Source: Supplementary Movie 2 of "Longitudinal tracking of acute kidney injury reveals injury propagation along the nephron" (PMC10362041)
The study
The authors block one branch of the left renal artery for 21 min, so about half the kidney is ischaemic, then reopen it. Through an abdominal imaging window they return to the same tubules by intravital 2-photon microscopy for up to three weeks.

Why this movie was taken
It shows a representative "Mid" region, the border between ischaemic and non-ischaemic tissue, in one living, anaesthetised CycB1-GFP mouse. Single panel; registered images from days 0, 3, 7, 14 and 21 (day printed; day 0 imaging begins about 2 h after reperfusion). Propidium iodide marks nuclei of necrotic cells (red; some labelled ⊥). Injected Alexa594-albumin labels blood plasma and is taken up by proximal tubules. Tubule autofluorescence (blue, NADH; green, FAD) shows the epithelium. GFP marks cells in S, G2 or M phase (arrowheads where labelled). Channels are merged in pseudocolours, so exact hues are uncertain. Scale bar 50 µm.

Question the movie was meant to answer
What happens to individual tubules in the border region over three weeks, in appearance, cell cycling and albumin signal, and does it differ between tubules?

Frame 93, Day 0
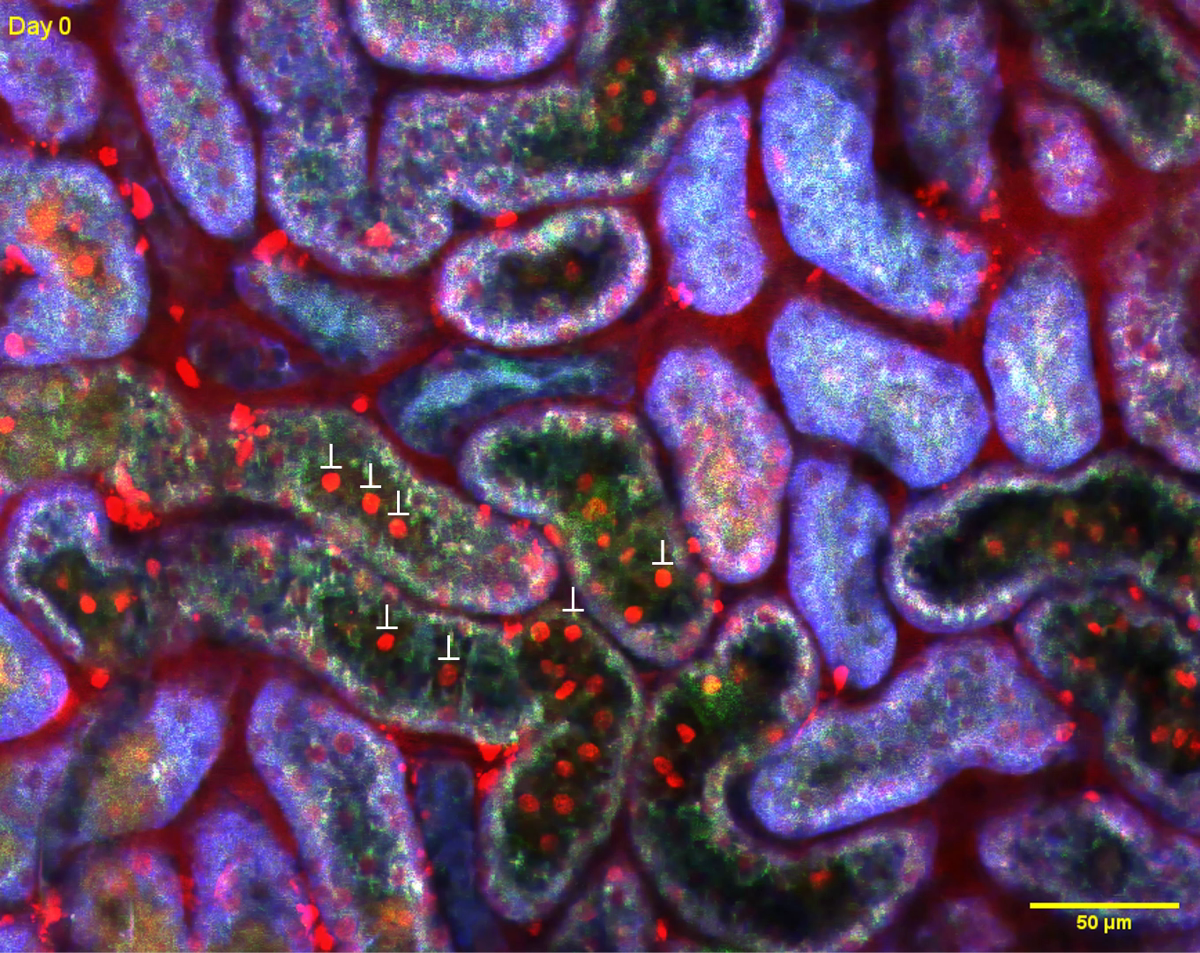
The outer cortex of a living kidney is mostly proximal tubule, and peritubular capillaries lie in the narrow spaces between tubules. Proximal cells reclaim most of the filtered salt, water and protein, taking up albumin by megalin/cubilin endocytosis. This work depends on mitochondrial respiration, so they tolerate oxygen loss poorly. The experiment asks whether each tubule in this border zone survives, repairs by cell cycling or fails, and whether neighbours share a fate.

About two hours after reperfusion, injury is already severe but patchy. Several tubules contain propidium-positive nuclei, so those cells have lost membrane integrity. Many of these nuclei lie in dark tubule centres inside a thin autofluorescent rim, suggesting that dead cells have detached into the lumen while some epithelium, or at least its basal part, remains. Immediately beside them, other tubules keep strong, even NADH signal and show few or no strongly stained nuclei, so their epithelium appears largely preserved. Such sharp contrasts probably reflect local differences in blood supply or in the segment sampled, though section depth also affects how much lumen is seen.

Injury may not be confined to the epithelium: equally bright, often irregular red bodies lie between tubules, perhaps dead endothelial, stromal or blood cells, or clumped dye. Labelled plasma fills the same spaces, consistent with restored perfusion, although a still image cannot show flow. No cell shows clear GFP yet.

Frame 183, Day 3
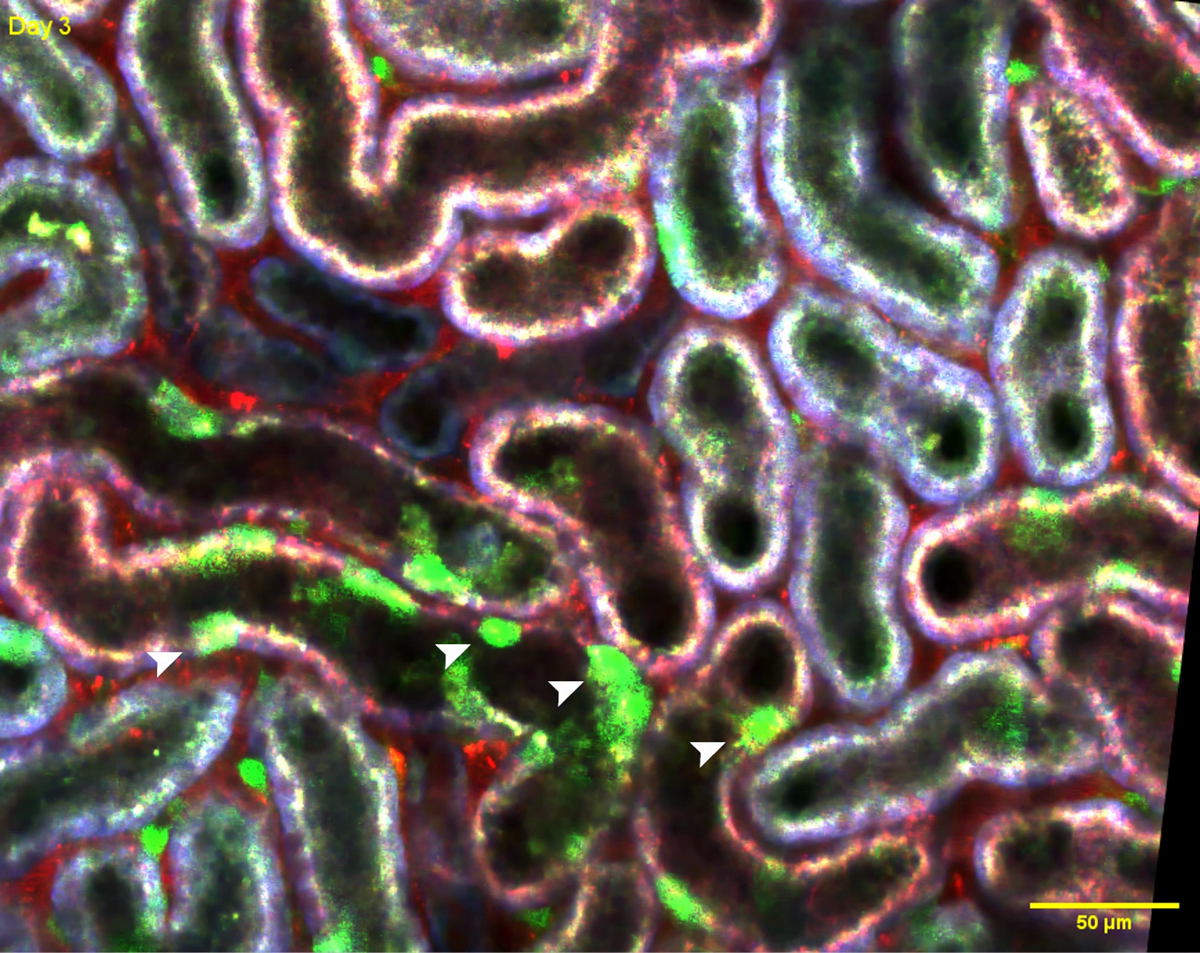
Between days 0 and 3, the injured tubules have moved from cell death to repair. The propidium-positive nuclei that crowded their lumens are gone, probably flushed downstream or cleared by phagocytosis, and few new ones appear (assuming the dye was given again). What remains is a thin epithelium around a wide lumen. Here GFP now marks cells in S, G2 or M phase, most heavily in the two long tubules that held the most necrotic nuclei. Some are broad, flat patches, as expected if survivors spread over gaps and divide to replace lost neighbours.

Replacement is uneven. The neighbouring hooked tubule also held several necrotic nuclei but has only a dim GFP patch, and the upper tubule, with a small group of them in its lumen, has a thin wall and no clear GFP. They may have lost fewer cells or be at another stage. The NADH-rich tubules keep a thicker wall with only occasional GFP, and their closed lumens have opened, probably as filtration and flow resumed and swelling eased.

Most thin walls, including that of the upper tubule, now carry a strong red band along the lumen, consistent with apical albumin uptake, so survivors may already be reabsorbing protein. Lower NADH would also make the wall look warmer. GFP-positive cells between tubules could be endothelial, stromal or immune.

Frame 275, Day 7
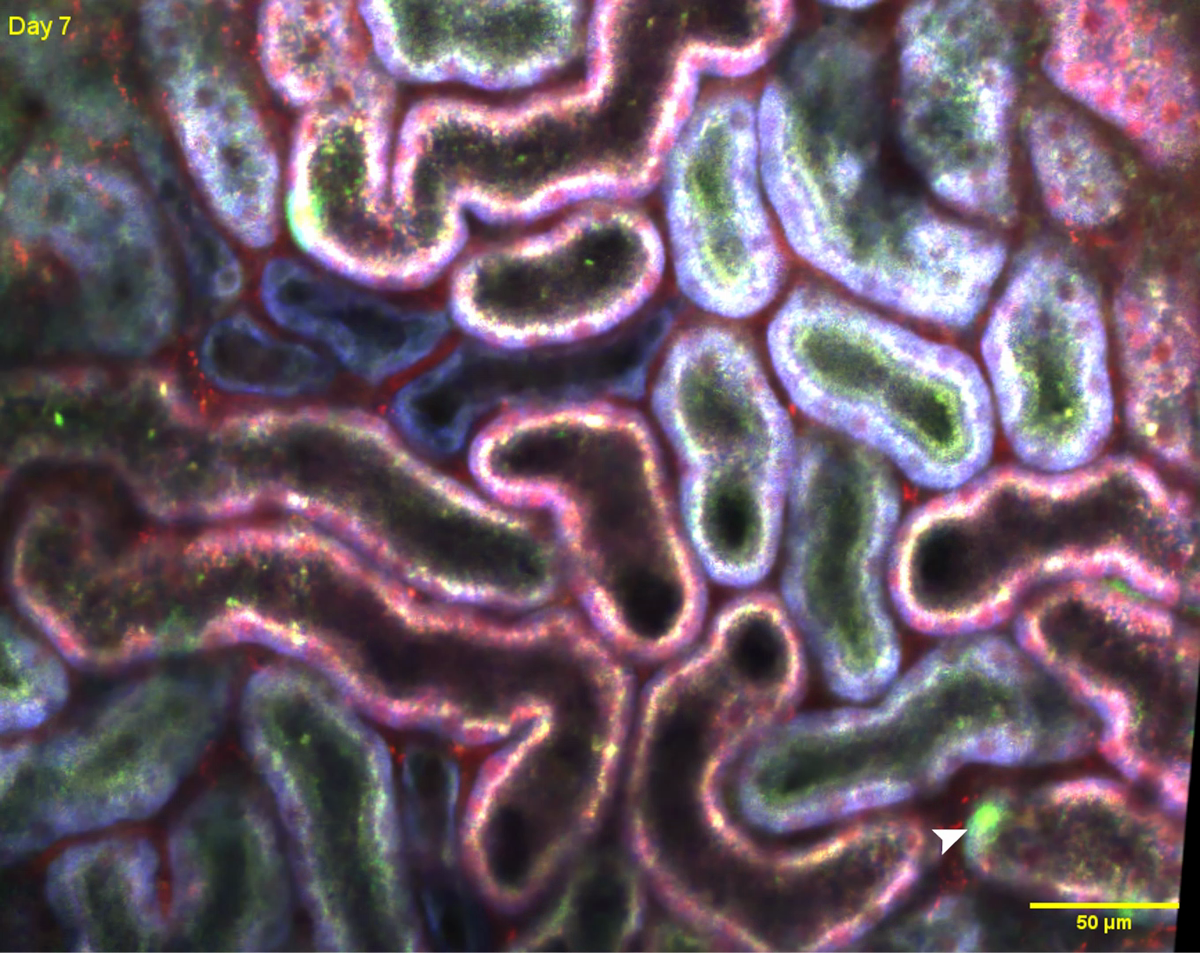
By day 7 the burst of proliferation is nearly over and the injured tubules look resealed. Where day 3 showed broad GFP-positive patches, the same tubules now have a continuous epithelium around an open lumen, with no new luminal necrotic nuclei evident. Only a few cells remain GFP-positive, including one newly marked in a bend of the upper tubule, the labelled cell at the lower-right tubule, and a faint, elongated one squeezed between two tubules. Survivors have probably filled the gaps and left the cycle as contact with neighbours returned, though arrest in G1 would also be GFP-negative.

The luminal albumin-like band seen at day 3 persists, now along a more continuous wall and partly granular, consistent with endocytic vesicles. NADH signal has risen relative to red in these walls, as expected if mitochondria are recovering, although the NADH-rich neighbours brightened too, so session settings may contribute. The barely cycling upper tubule has the same band, so it may mark an albumin-avid segment rather than injury. S1 is the main site of albumin reabsorption in other intravital work (PMC8988037).

The NADH-rich tubules keep thick walls, and some lumens have narrowed. The spaces between tubules remain narrow, without obvious scarring or tubule loss.

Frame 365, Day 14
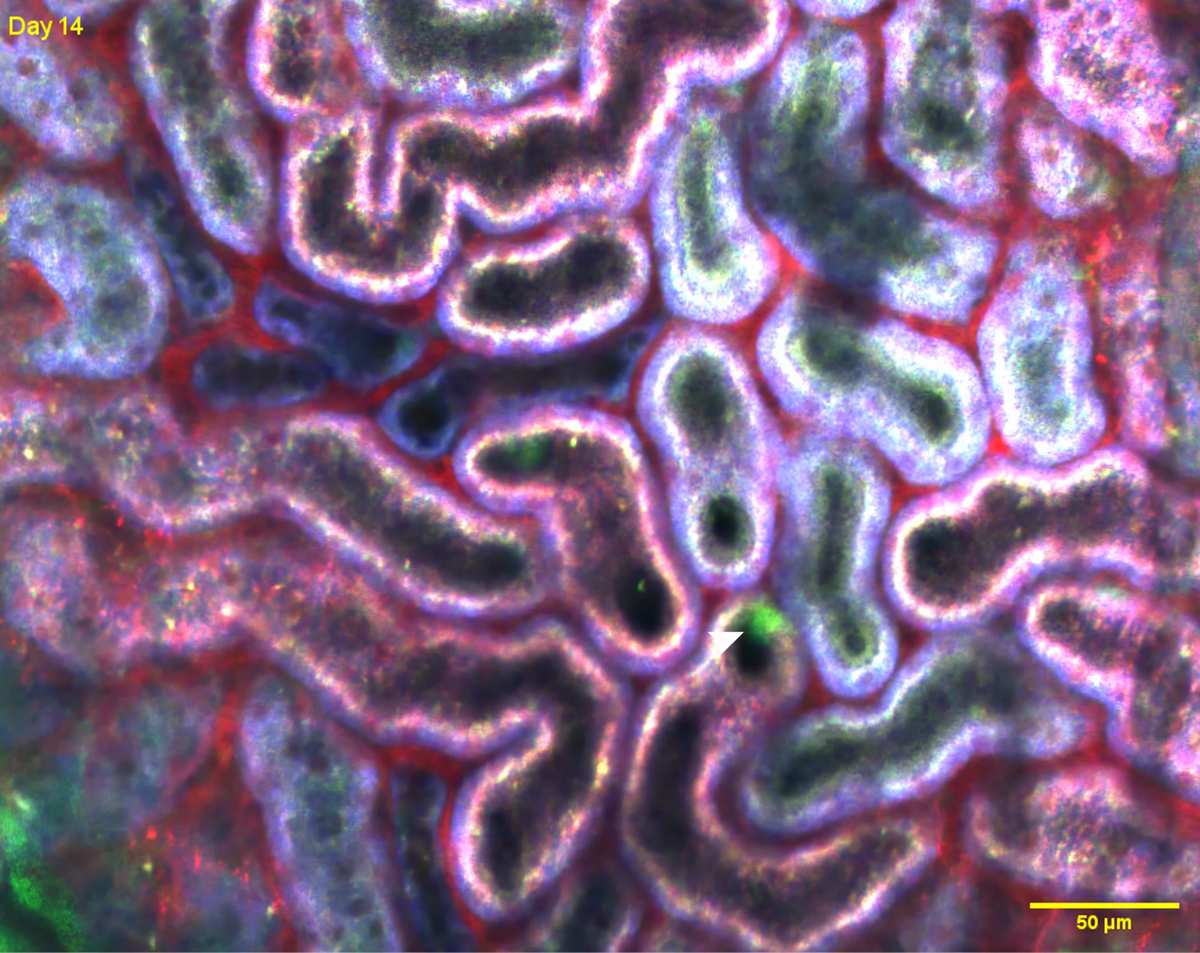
Between days 7 and 14 the border region settles into maintenance, with the injured tubules surviving as continuous epithelium around open lumens. The GFP-positive cell in the bend of the upper tubule is gone, as expected if it finished mitosis and degraded its cyclin B1 reporter. The labelled lower-right cell is also lost, though that tubule is now cut more through its wall. One bright new GFP cell sits at the tip of the curved tubule, with a fainter signal in the hooked one, suggesting scattered late replacement rather than another wave. A broad green haze at the lower-left edge has no cell outline, so I do not count it as cycling.

Repaired walls now show a clearer NADH-rich outer layer beneath a bright luminal band, probably mitochondria below apical albumin vesicles, so polarity and metabolism seem to be recovering. The NADH-rich neighbours show no comparable gain in red relative to NADH, so the two groups still differ in albumin-like signal. Dim, albumin-poor tubules between them are probably distal nephron. Brighter plasma could reflect dose or timing. The tubules remain closely packed, without obvious atrophy.

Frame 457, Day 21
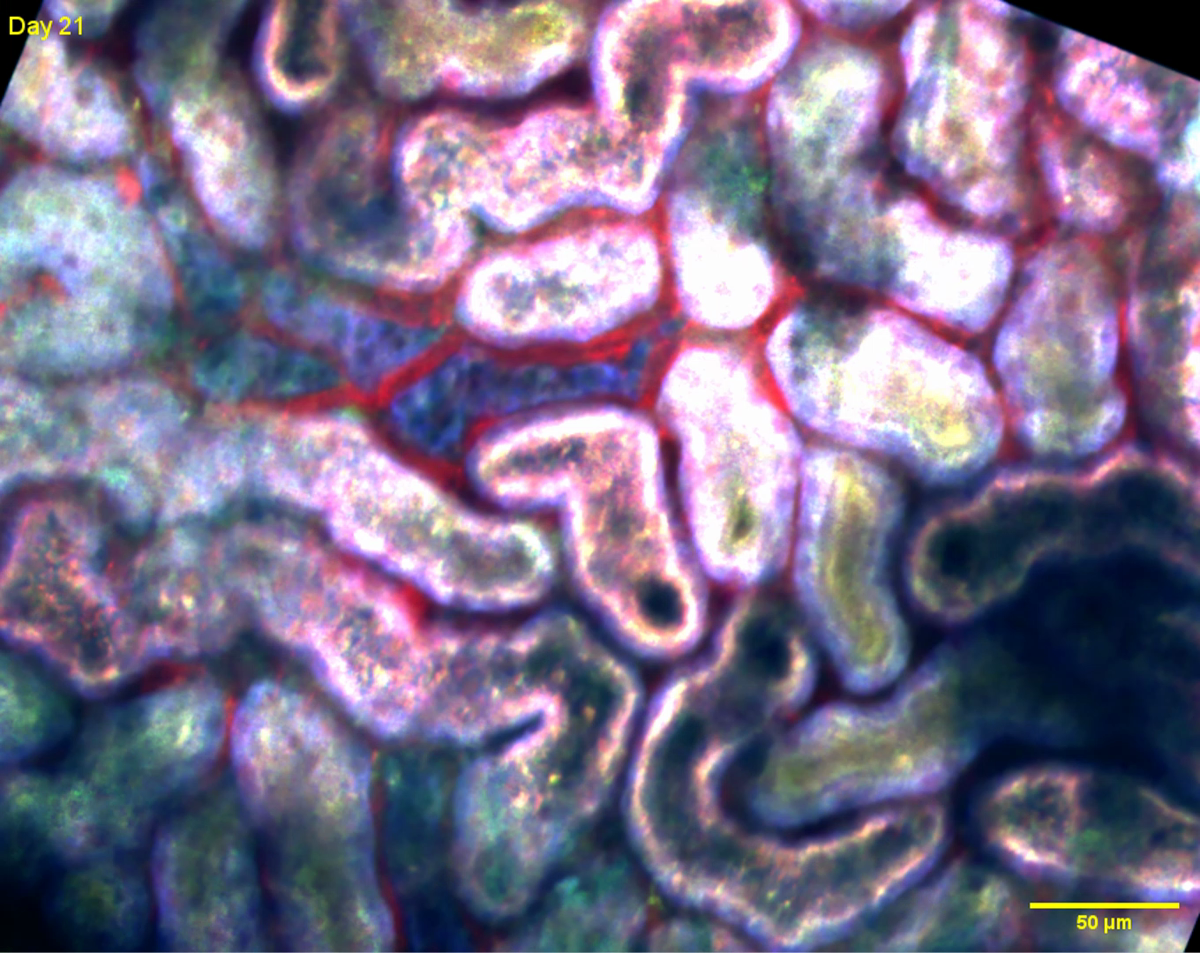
By day 21 the border epithelium is largely quiescent, and nearly every tubule that can still be followed has survived. The GFP-positive cell at the tip of the curved tubule is no longer visible, as expected if it finished dividing or left this optical plane, and no clear new cycling or necrotic cells appear. That tubule keeps its thin wall, open lumen and granular luminal albumin band.

Several other lumens have closed, in both repaired and NADH-rich tubules, probably from lower filtration or tubular flow during this session, or a shifted focal plane. The NADH-rich tubules have turned paler, some with yellowish luminal contents, so the two groups look more alike. This is weak evidence for new albumin uptake: in most of them green rises with red relative to NADH, and several are nearly saturated. Altered NADH/FAD balance, filtered label or session brightness could produce it, so it does not overturn a segment difference. The presumed distal tubules remain albumin-poor.

At lower right, epithelium and plasma fade together, more likely from blocked light or altered tissue contact than tubule death.

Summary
Proximal tubules reclaim filtrate using mitochondrial energy, so lost blood flow can kill their cells, and survivors must rebuild the wall. At day 0, about 2 h after reperfusion, propidium-positive nuclei crowd some tubules, many in the lumen, while NADH-rich neighbours look largely preserved. By day 3 these nuclei have gone. Thin epithelium surrounds open lumens, GFP marks cells in S, G2 or M, mostly in the tubules that held the most necrotic nuclei, and a luminal albumin-like band is already strong in most thin walls. By day 7 few cells are cycling and the walls look continuous, though barrier function was not tested. At day 14 an NADH-rich layer lies clearly beneath the luminal band, consistent with recovering polarity, and one bright cell is cycling. By day 21 there is no clear cycling or necrosis, and most traceable tubules persist. Many lumens have narrowed and NADH-rich tubules look paler, but brightness, saturation and focus differ in this session.

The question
The movie answers this partly. Tubule fates clearly differ: tubules with many necrotic nuclei at day 0 become thin-walled, and several contain GFP-positive cells at day 3, whereas NADH-rich neighbours keep thicker walls and cycle little. The match is imperfect, because the hooked tubule held several necrotic nuclei but shows only dim GFP at day 3. By day 7 cycling has mostly stopped, with one bright cell at day 14. Injured tubules survive without obvious atrophy, unlike examples in the study's other two movies, where tubules labelled atrophic appear by day 7 or 14. Albumin-like signal differs sharply between the two groups on days 3–14; the apparent convergence at day 21 is not specific to albumin. Segment identity and absolute uptake remain unresolved, because no segment marker is shown, channels are merged, and dose, depth and brightness vary. One region cannot show how common these fates are.

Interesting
Necrosis and later albumin-like signal largely mark the same tubules here, but injury need not cause the signal. The barely cycling upper tubule has it, and in the study's injury-propagation movie the tubules with a clear albumin band show little necrosis while the necrotic tubule has little of it. Segment identity, with S1 most albumin-avid (PMC8988037), fits better; that movie also argues against S1 being generally more vulnerable. Local blood supply may decide which segments die. Confidence is moderate. Pre-injury albumin imaging and segment staining would test it.

Luminal necrotic nuclei may include cells shed upstream, so they need not measure local death. GFP at day 3 in the two long tubules supports some local loss, but the hooked and upper tubules held luminal necrotic nuclei with little or no GFP, as expected if some nuclei were passing through. Confidence is low to moderate. Labelling cells by position before ischaemia and imaging the first hours would test it.

Several bright GFP-positive cells lie between tubules at day 3 and are gone from those sites at day 7, when only a faint, elongated one is seen elsewhere. Bright red bodies also lie between tubules at day 0, so the interstitium may be injured and then join a brief proliferative response. The location is fairly clear, the identity a guess. Lineage reporters or day 3 tissue staining with CD31, PDGFRβ and CD45 would identify them.

